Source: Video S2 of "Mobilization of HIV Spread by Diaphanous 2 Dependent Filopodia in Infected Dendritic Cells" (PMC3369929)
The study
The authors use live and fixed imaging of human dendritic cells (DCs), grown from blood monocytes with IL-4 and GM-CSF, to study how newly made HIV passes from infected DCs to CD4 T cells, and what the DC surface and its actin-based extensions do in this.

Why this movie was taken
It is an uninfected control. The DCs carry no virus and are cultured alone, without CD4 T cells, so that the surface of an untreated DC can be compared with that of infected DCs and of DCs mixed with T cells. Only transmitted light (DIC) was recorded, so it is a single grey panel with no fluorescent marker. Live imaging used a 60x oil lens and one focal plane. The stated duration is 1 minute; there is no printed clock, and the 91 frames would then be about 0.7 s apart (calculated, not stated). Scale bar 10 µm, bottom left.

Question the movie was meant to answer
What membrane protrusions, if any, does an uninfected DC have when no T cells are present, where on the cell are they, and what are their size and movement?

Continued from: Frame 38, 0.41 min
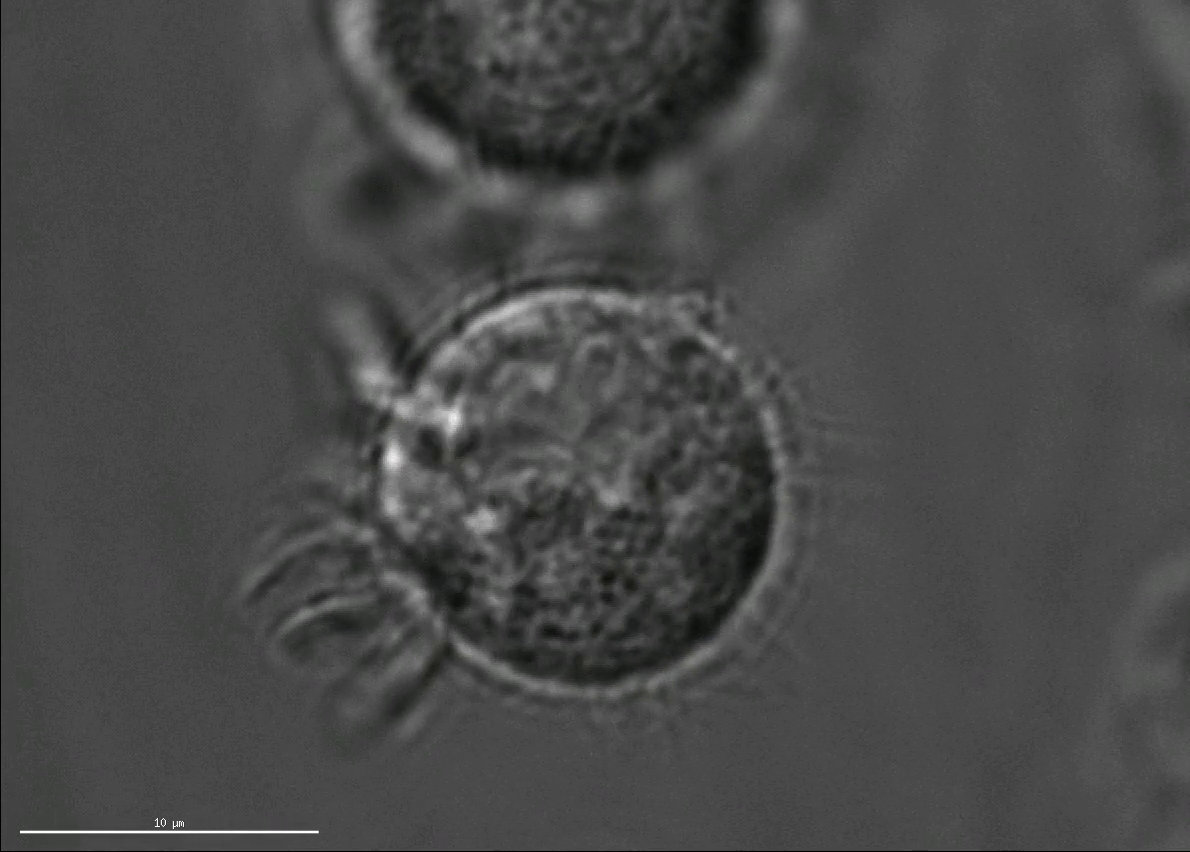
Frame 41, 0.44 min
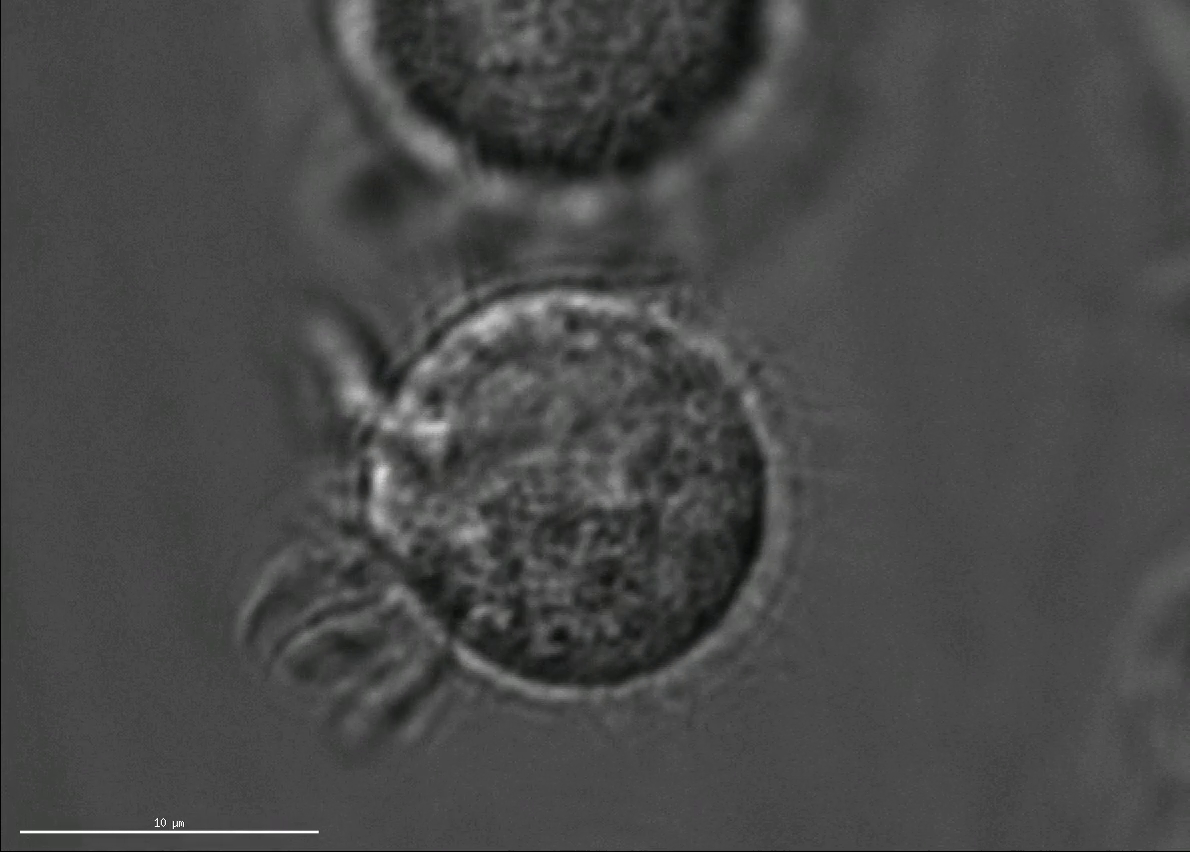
The dendritic cell takes another short rolling step, and its large protrusions behave as parts of its surface carried along rather than as independently moving arms. The outline shifts about 0.3 µm toward the flank bearing the broad process, mostly after the first 0.7 s, while the neighbouring cell stays put. The second process, higher on that flank, moves farther, nearly 1 µm outward at its tip, and keeps its reach of about 4 µm. The lower tip of the broad process hardly moves. Translation plus a few degrees of rotation would give this mismatch, although the broad process could also be touching the substrate or bending slightly.

The curved contours and small ring in the smooth area disappear as coarse granules come into view near the lower margin, again suggesting tilt. The broad process's outer edge becomes smoother and more continuous, supporting a pleated veil. The upper right folds fade and right-hand filopodia weaken, probably with the roll; retraction cannot be excluded.

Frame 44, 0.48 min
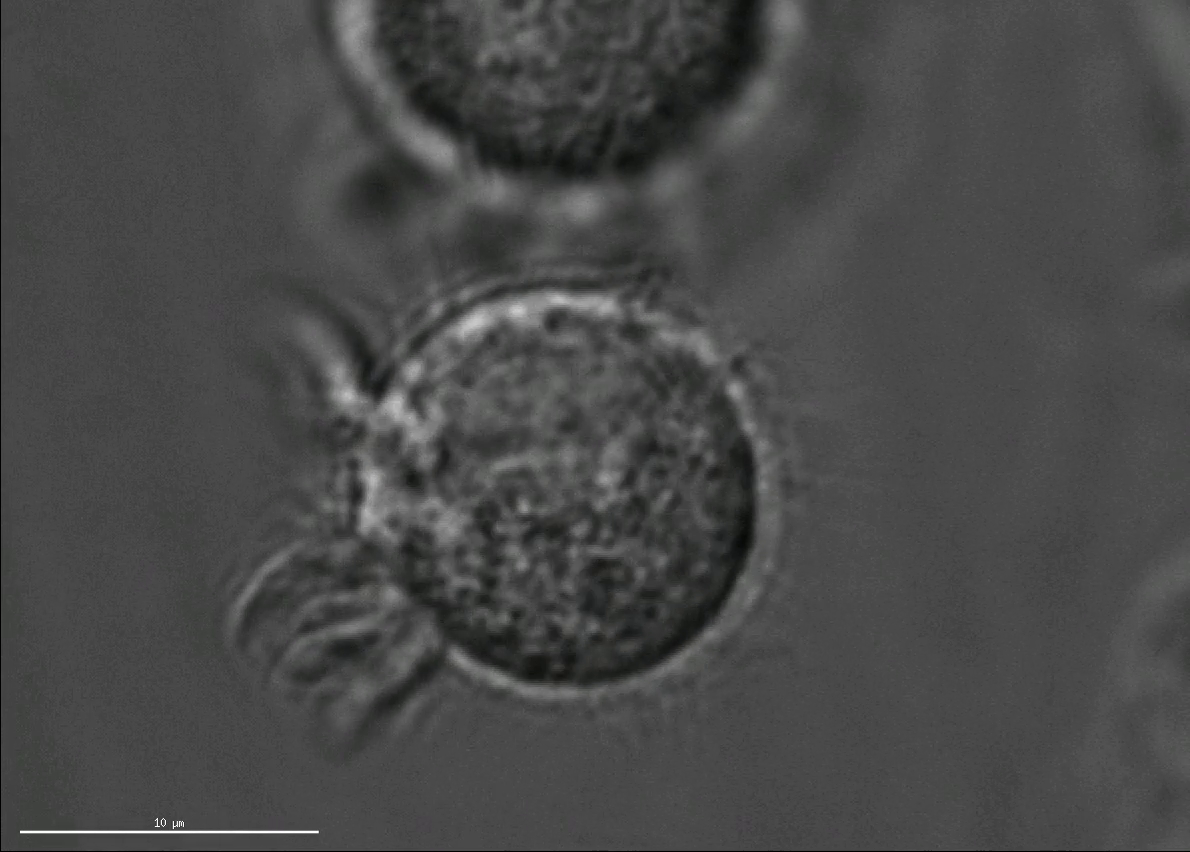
The dendritic cell finishes the rolling step seen in the last note, then keeps tilting almost in place. Its outline moves about 0.3–0.4 µm toward the flank bearing the large protrusions, mostly in the first 0.7 s, and then barely shifts. Its interior keeps changing: the coarse granules near the lower margin fade, the bright bar near the second process's base breaks into a patch, and the smooth area becomes more uniform above the granular half. Tilt fits this lag best, though organelle movement could contribute.

The second process now looks more curved, with a faint arc extending perhaps 4–5 µm from its base. It could be bending or lengthening, but its distal part is blurred and more of it may simply be coming into view. The broad process follows the cell with its reach and pleats intact. Small projections reappear at the upper right margin, through refocusing or renewed ruffling, while right-hand filopodia persist at about 3 µm without clear growth.

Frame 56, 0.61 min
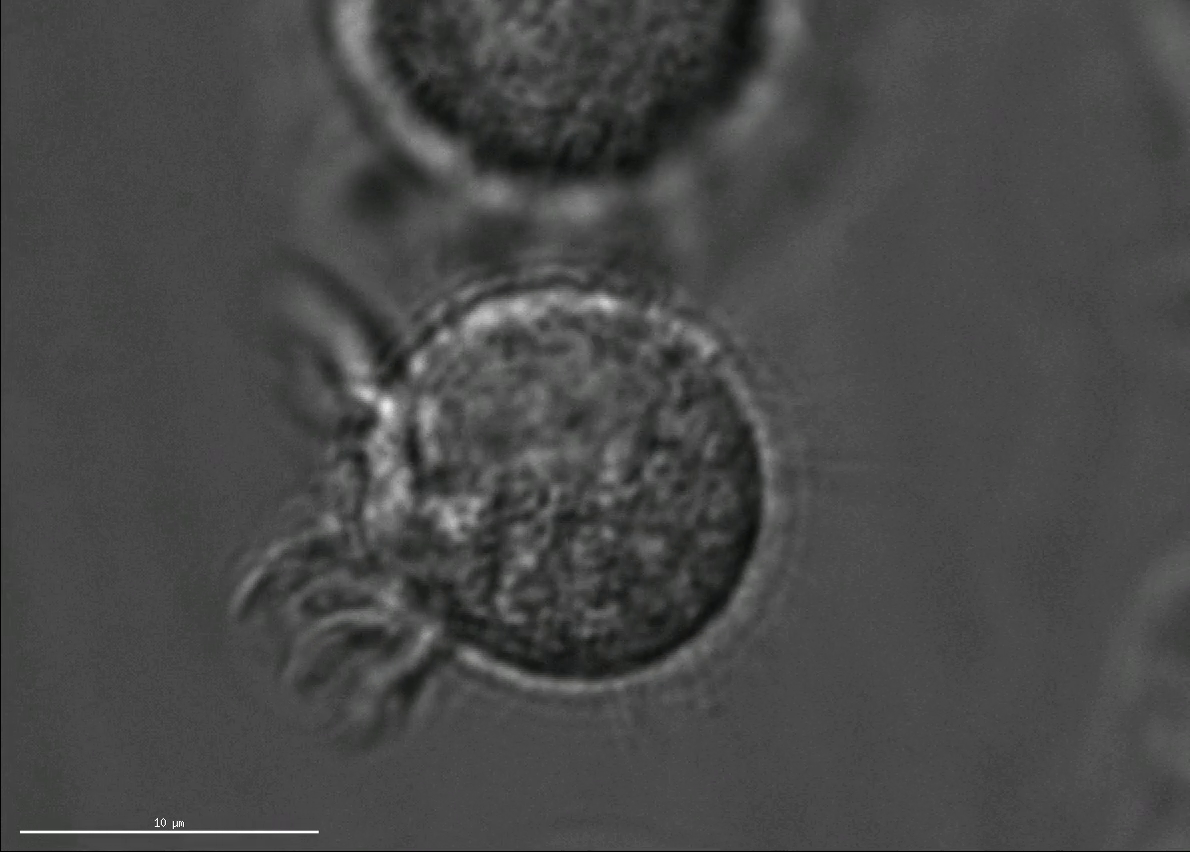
The dendritic cell pauses and then slips back slightly, after having travelled about 2 µm toward its large protrusions. Over about 8 s its outline creeps roughly 0.1 µm further that way, holds, then moves about 0.3 µm the other way in the last 4 s; the neighbouring cell stays put. A loosely attached, rolling cell would do this, but a crawling cell can also slip, so so small a reversal does not decide between them.

The second process's base travels farther, close to 0.8 µm toward the cell body, and the broad process's outer edge turns upward around the flank, so a few degrees of rotation accompany the slip. The second process's shaft sharpens and reaches about 5–6 µm, which weakens the idea that it had just lengthened. The broad process keeps its reach, but its straight ridges become arched folds; tilt contributes, though real flexing of an actin-supported veil is now more plausible.

A dark cleft lengthens beside the nearby margin, and midway a thin curved border shows on the far side of the smooth area before fading, so both may be edges of the nucleus. A few fine filopodia become clearer along the lower margin, probably through refocusing.

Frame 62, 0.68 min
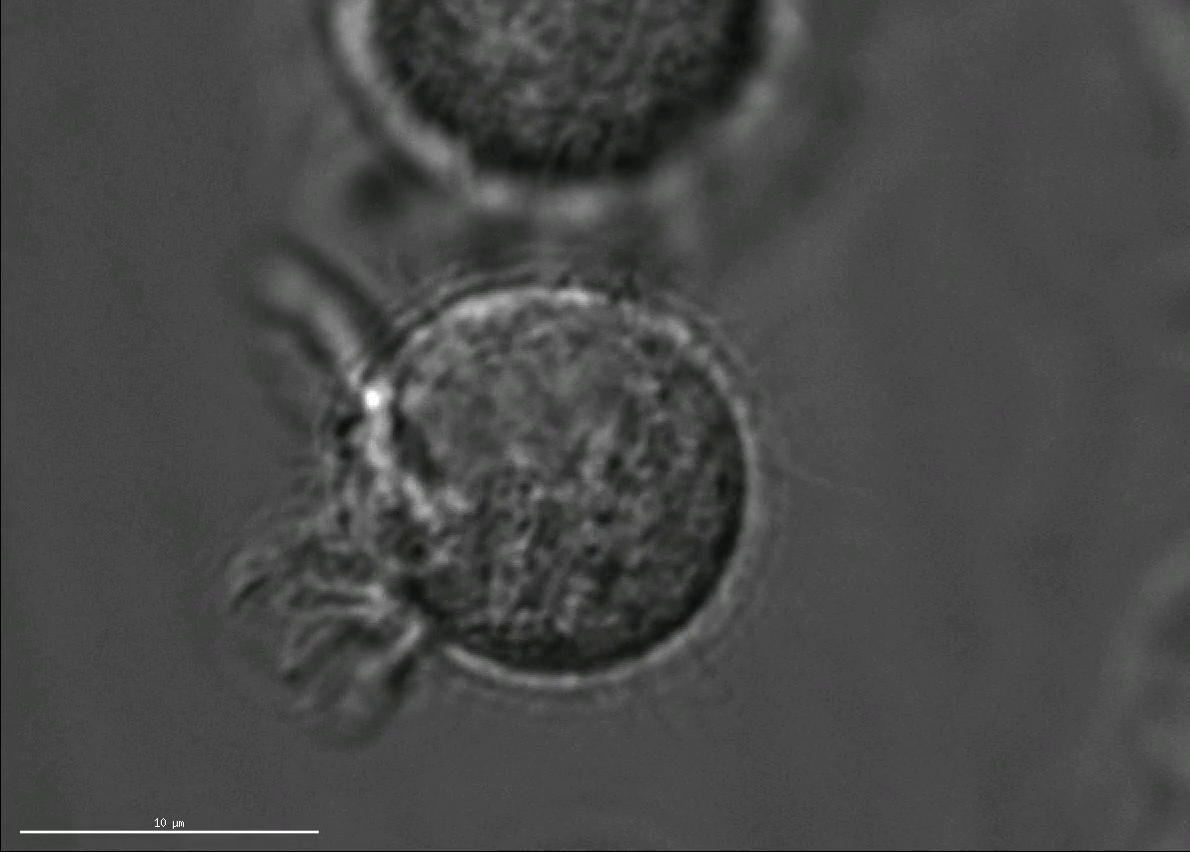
The dendritic cell moves on toward the flank bearing its large protrusions, more than undoing its recent slip, so its travel has been mainly one way. Its outline shifts about 0.6 µm, half of it in the final 0.7 s, while the neighbouring cell stays put. Slow crawling or passive rolling could both give such uneven steps. The second process's base moves slightly upward as a fine right-hand filopodium swings downward, as a small rotation would produce.

That filopodium now shows as a single curved hair reaching almost 4 µm, slightly longer than earlier estimates. Its curve suggests a flexible shaft, and its tip sweeps roughly 1 µm, so it is probably free rather than fixed to the substrate. Other fine hairs fade, probably out of focus. The second process becomes a better-defined, thick shaft about 5–6 µm long; tilt could reveal this without growth.

The broad process keeps its reach, but its arches give way to finer, straighter ridges, and the margin between the two large protrusions becomes rough with small folds. Ruffling is plausible, but the dark cleft also widens into a wedge beside the smooth area, so tilt probably contributes.

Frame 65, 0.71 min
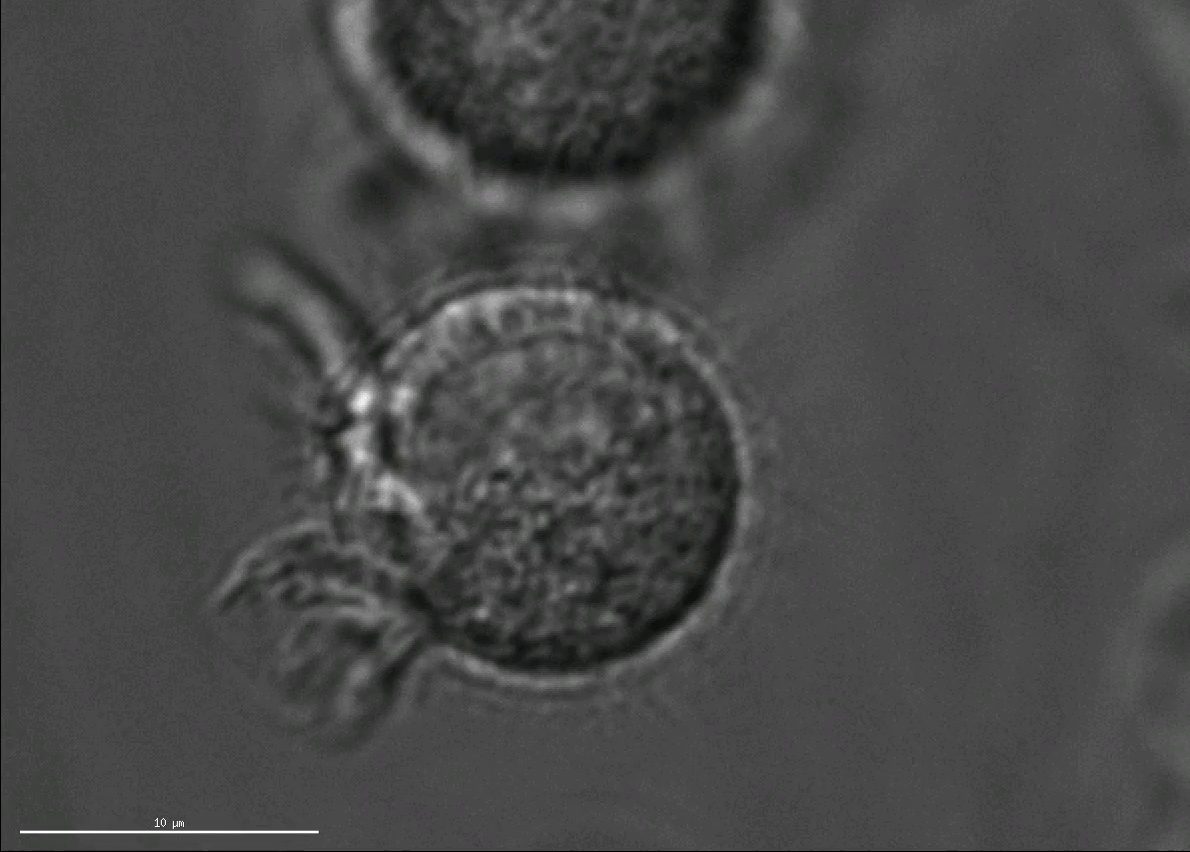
The dendritic cell continues toward the flank with the large protrusions, and its tilt now gives the clearest evidence for a nucleus. Over about 2 s its outline moves roughly 0.3 µm that way while the neighbouring cell stays put. A curved border gradually appears beneath the upper margin, capping the smooth area, with small round bodies, probably vesicles, in the rim of cytoplasm above it. The dark wedge narrows to a slit along the same boundary, so it is more likely the nuclear edge than a membrane fold.

The second process's blurred tip moves outward by about 0.6 µm, slightly more than its base (about 0.4 µm). Rotation or refocusing could explain this, though slight bending or extension remains possible. The broad process's tip shifts about 0.5–0.6 µm outward, and its upper edge becomes a smooth arch, again favouring a pleated veil. The rough margin between the two smooths and the long right-hand filopodium fades, probably out of focus; neither shows clear retraction.

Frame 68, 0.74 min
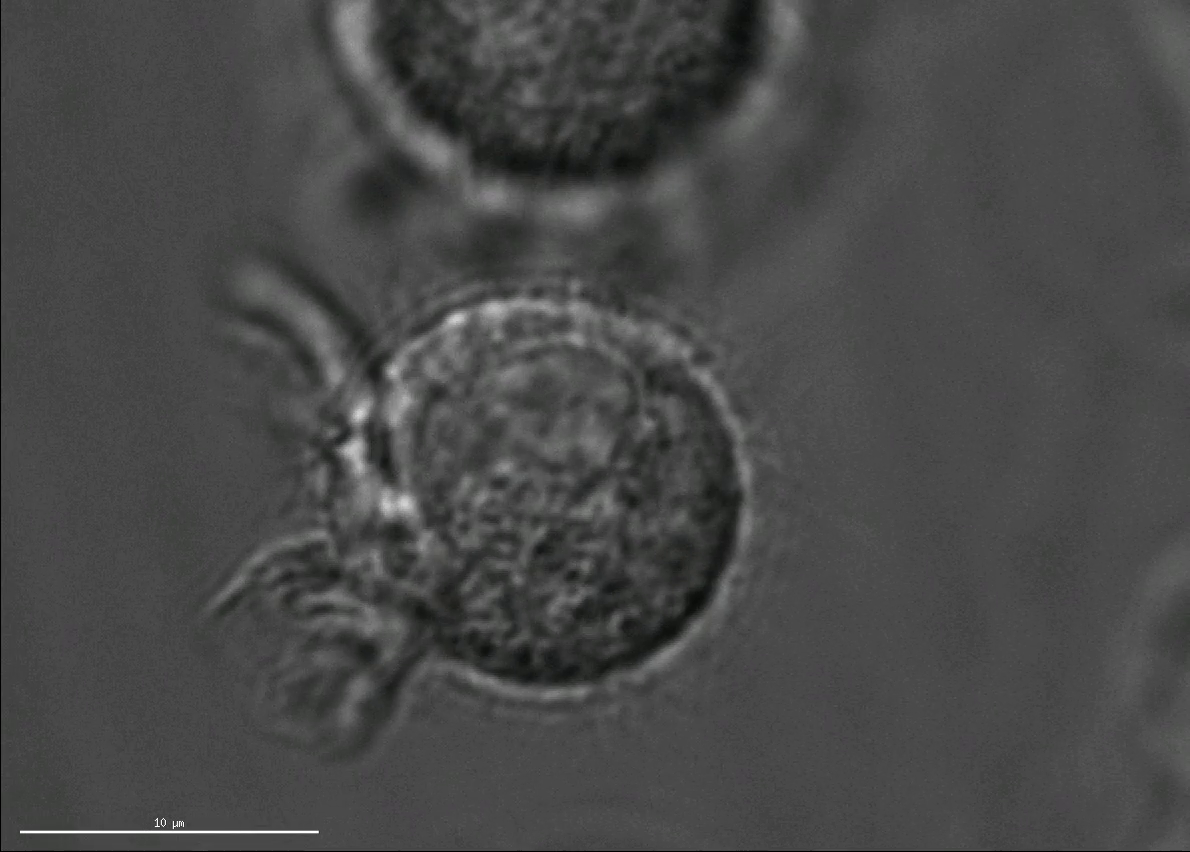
The dendritic cell briefly changes direction, slipping sideways away from its neighbour with no further advance toward the flank with the large protrusions. Its outline moves about 0.4 µm in roughly 2 s, most clearly in the middle of the interval, while the neighbouring cell stays put. A weakly attached cell could be nudged like this, but so small a slip does not tell passive movement from crawling.

Continued tilt probably brings more of the nucleus into focus: the curved border now runs down its right side as well, enclosing a smooth body roughly 7–8 µm wide, with coarse granules crossing its lower part. This strengthens the nuclear reading, still without a DNA marker. The bright patch near the left margin condenses into a spot above a small, dark round body, possibly a vesicle.

Both large protrusions travel with the cell without clear lengthening. A second contour sharpens under the second process's shaft, so it may be a folded sheet or paired processes rather than a single rod. Right-hand filopodia are faint, probably lying out of the focal plane.

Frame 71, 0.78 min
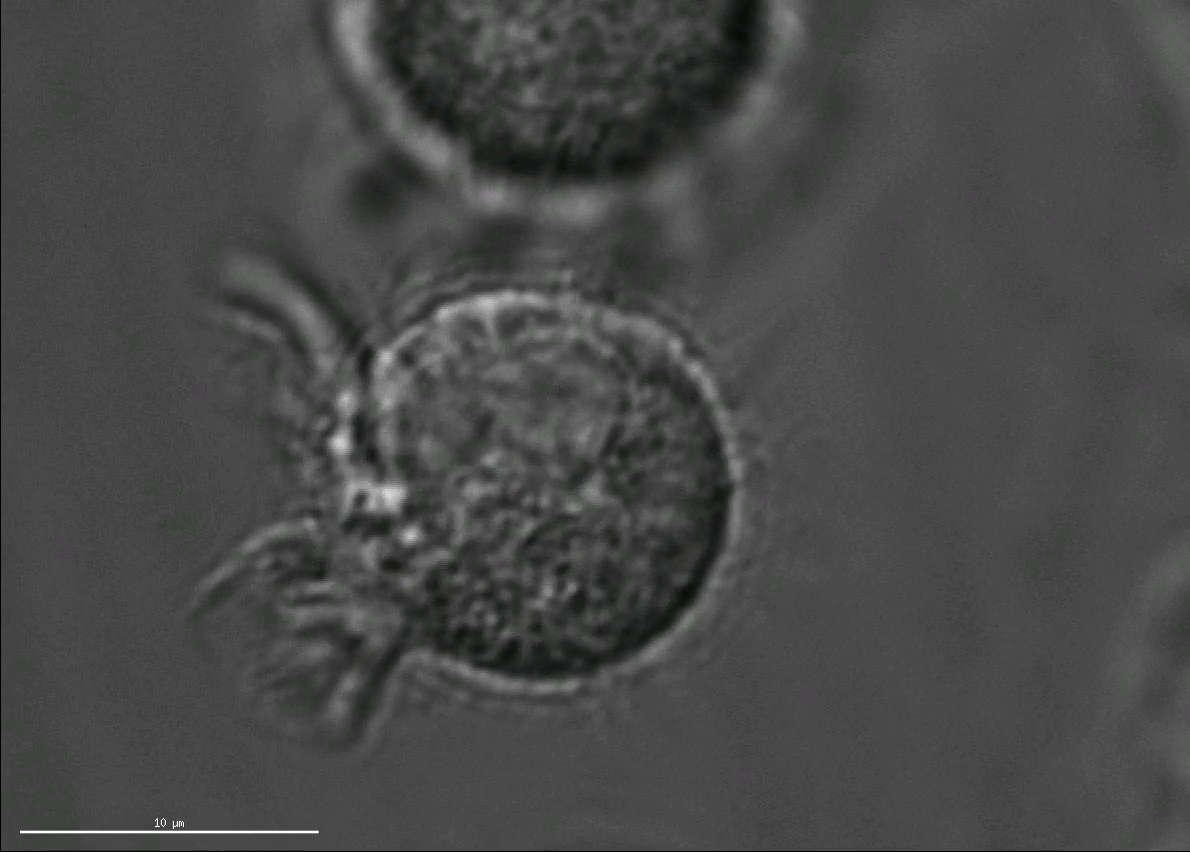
The dendritic cell resumes its travel toward the flank with the large protrusions and recovers part of its slip away from the neighbour. Its outline shifts about 0.4 µm in two short steps, one in the first 0.7 s and one in the last, while the neighbouring cell stays put. The bright patch near the left margin travels farther, almost 0.9 µm, and broadens into two lobes as a small bright spot, possibly a vesicle, sharpens beside it. The presumed nuclear border splits into flatter arcs along its top but persists on its right side, and the granules below look finer. Renewed tilt probably explains these changes together, though organelles may also be moving.

The broad process's outer tip shifts about 0.5 µm, close to the body's own movement, and the second process also follows, so neither clearly extends. The pleats straighten somewhat, through flexing or tilt. Fine right-hand filopodia persist at about 2 µm without measurable growth.

